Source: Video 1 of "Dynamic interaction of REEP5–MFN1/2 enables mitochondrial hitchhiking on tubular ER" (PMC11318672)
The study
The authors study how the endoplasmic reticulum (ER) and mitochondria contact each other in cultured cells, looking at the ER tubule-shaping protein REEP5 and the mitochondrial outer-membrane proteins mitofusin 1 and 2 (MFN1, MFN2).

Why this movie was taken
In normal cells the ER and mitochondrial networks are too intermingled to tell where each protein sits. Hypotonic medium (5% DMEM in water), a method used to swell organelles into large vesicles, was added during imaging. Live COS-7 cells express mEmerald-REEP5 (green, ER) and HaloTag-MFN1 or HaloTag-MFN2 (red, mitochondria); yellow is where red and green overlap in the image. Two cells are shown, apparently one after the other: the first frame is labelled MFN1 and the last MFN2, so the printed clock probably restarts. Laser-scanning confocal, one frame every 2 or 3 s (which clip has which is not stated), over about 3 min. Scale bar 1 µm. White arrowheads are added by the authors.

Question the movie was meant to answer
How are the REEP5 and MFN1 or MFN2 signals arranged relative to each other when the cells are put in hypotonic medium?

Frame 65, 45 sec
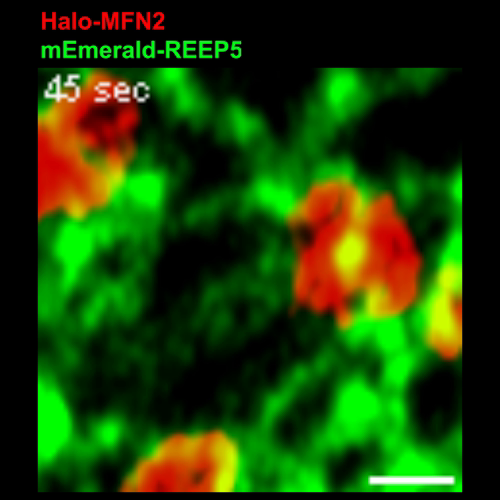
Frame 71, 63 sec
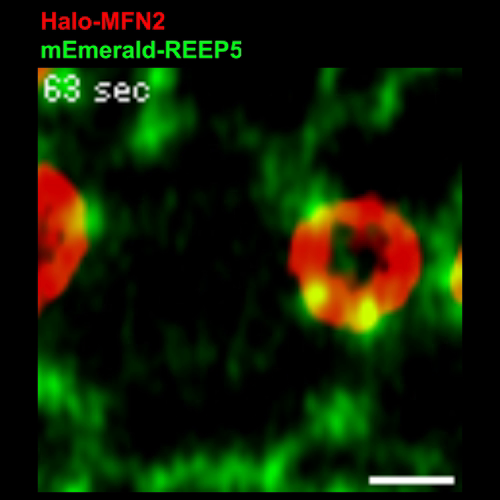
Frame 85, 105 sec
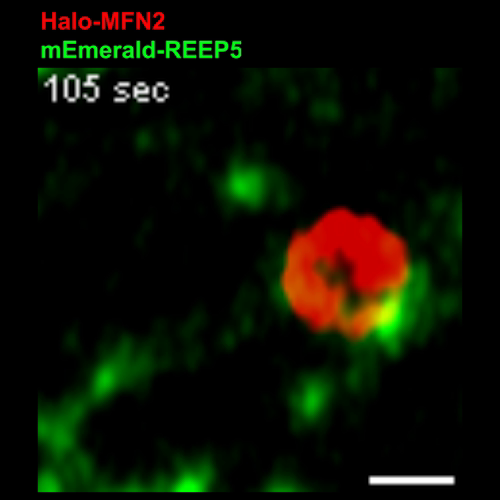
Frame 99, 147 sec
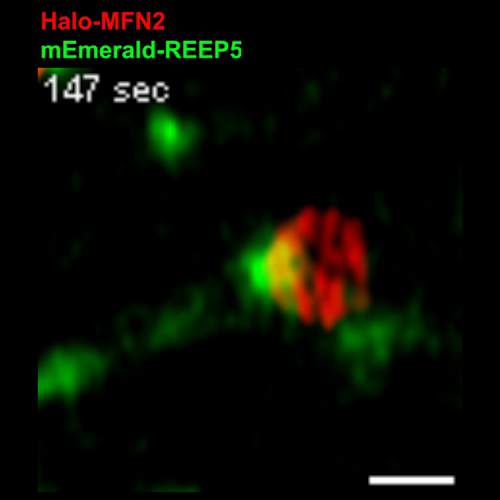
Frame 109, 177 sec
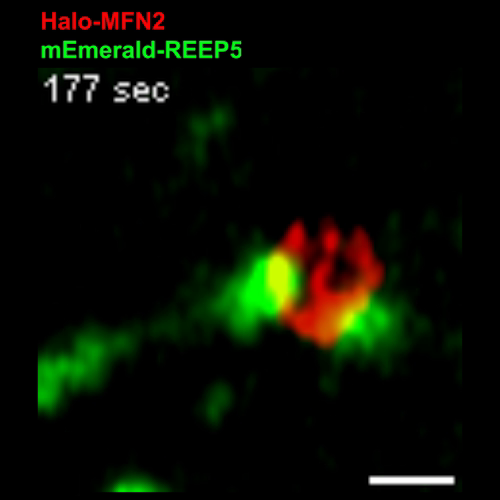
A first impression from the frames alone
REEP5 signal persists inside the hole of the MFN2 ring, as if ER passes through or indents the mitochondrion. Frames: before the ring opens, REEP5 lies over the mitochondrion's centre as a strip (0-9 s) and then as a spot between two lobes (45 s). Once the centre clears, weak REEP5 can still be seen inside the hole at 54, 63, 75, 120, 147, 156 and 165 s, while the hole is nearly free of MFN2. The ring is thick-walled with a small hole and does not inflate. Inference: this may be a doughnut-shaped or cup-shaped mitochondrion with an ER tubule through or into it, rather than a swollen sphere. The central overlap at 0-45 s would then be the same ER element seen before the hole resolved. Known: doughnut and cup-shaped mitochondria occur in stressed cells. Alternative: out-of-focus ER above or below shows through the dim centre. The notes treat the ring mainly as a rounded vesicle and do not follow REEP5 within the hole.

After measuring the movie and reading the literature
Faint ER signal inside a ring-shaped mitochondrion
Some ER label falls inside the dark centre of one ring-shaped mitochondrion, but it is weak and one-sided; ER lying just above or below is the likeliest cause, and this movie cannot rule out ER pressing into the mitochondrion.

When cells are put in dilute medium, mitochondria round up and appear as rings in a confocal slice. The first reader saw the ER protein REEP5 in the hole of one MFN2-labelled ring and asked whether ER passes through, or into, the mitochondrion.

The decisive test cannot be run: there is no z-stack, and no matrix marker in this cell. What can be measured is a faint signal in one mitochondrion. The centre exceeds the median of equal-sized discs placed outside in 40 of 42 frames, but exceeds their 95th percentile in 0 of 31 frames before 147 s and 5 of 11 after. It favours the left side (19.5 vs 6.6) and persists. A separate spot near the centre appears in only 7 of 42 frames; mostly it is the inner edge of ER touching the wall. It is strongest at 156-168 s, when a bright left contact reaches inward.

A tubule threading a doughnut is unlikely. Running along the optical axis it should look two to three times brighter than an in-plane tubule, whereas the centre stays well below nearby ER. The thick wall needs no doughnut either: a saturated hollow sphere of radius 0.70 um reproduces it, although a torus can too.

I favour ER resting on the upper or lower surface, at about 60%. Centre REEP5 rises as the red outline shrinks (rho -0.69, n=36; -0.43 with time removed), as if the slice moved toward a cap. Several results go the other way. The relation vanishes in frames 99-109 (rho 0.07). Centre REEP5 is no blurrier than ER outside. Video 2's larger MFN2 ring holds REEP5 in 26 of 28 early frames, but in 14 of 16 frames with a dark red centre it does so without red blur, so it is a repeat rather than a clean control. In Video 3 one mito-RFP ring is dark inside, which a matrix-filled sphere should not be, if that label is in the matrix; it contains no REEP5 (all). MFN1 rings are nearly empty once open, 0 of 2 against 2 of 2 MFN2 rings, too few to compare.

So ER pressing into the wall or a cup remains possible, about one in five to one in four. Ring and cup mitochondria requiring mitofusins are already known under depolarisation. The paper's Fig. 2A bottom row appears to show this same mitochondrion with green reaching inward, labelled only as a contact. Seen: weak, one-sided REEP5 in the centre. Untested: its depth, the mitochondrion's shape and any cause.

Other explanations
1. ER indents the left wall, or occupies a cup (about 25%). For: REEP5 runs from the left contact into red-poor gaps at 156-168 s; points (b), (c), (d) above. Against: no consistent red-green exclusion beyond rotation controls; the Video 3 ring is empty of REEP5 in 4 of 4 frames; late red is dim and fragmented.
2. ER tubule through an en-face doughnut (about 5%). For: a torus fits the red ring as well as a sphere does. Against: an axial tubule should look 2.4-3 times brighter at the centre than an in-plane tubule, but centre means are 1-34 versus 93-248 for the brightest isolated tubule point, frames 76-98. A tilted or thinner tubule is less excluded.
3. Display or noise artefact only (about 10%). For: clipping, noisy late frames. Against: persistence and left bias, near-empty MFN1 rings.

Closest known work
Nearest: PMC4247758 (opened), letter on mitochondrial spheroids: ring- or cup-like mitochondria around a lumen, requiring MFN1 or MFN2, CCCP-induced. Same: a ring- or cup-like mitochondrion linked to mitofusins. Left as new, if true: a REEP5-marked ER contact entering such a cavity, live, in hypotonic medium; not demonstrated here.
PMC11318672 (source, opened): Fig. 2A appears to show this mitochondrion; interior signal not discussed.
PMC4669776 (opened): ring-shaped mitochondria in fly photoreceptors, sometimes engulfing cytoplasmic components such as pigment granules; EM, no ER claim in passages read.
PMC11069511 (opened): hypotonic giant organelle vesicles, an ER vesicle touching an MFN2-labelled mitochondrial vesicle; nothing on ER inside a mitochondrion in passages read.
PMC10624822 (abstract opening only): doughnut mitochondria known in other settings.

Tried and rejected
Red-green exclusion inside the ring: no consistent sign against rotated controls. Wall thickness and hole red level as sphere/doughnut test: both models fit. Sharpness as test of out-of-focus ER: did not show extra blur, so it does not support projection. Video 2's MFN2 ring as a clean sphere control: weakened, because its red centre is dark while REEP5 persists. Tracking the 0-45 s strip: blocked by dark frames. Nine literature searches returned no case of ER threading a doughnut mitochondrion in hypotonic cells; they match titles and abstracts only.

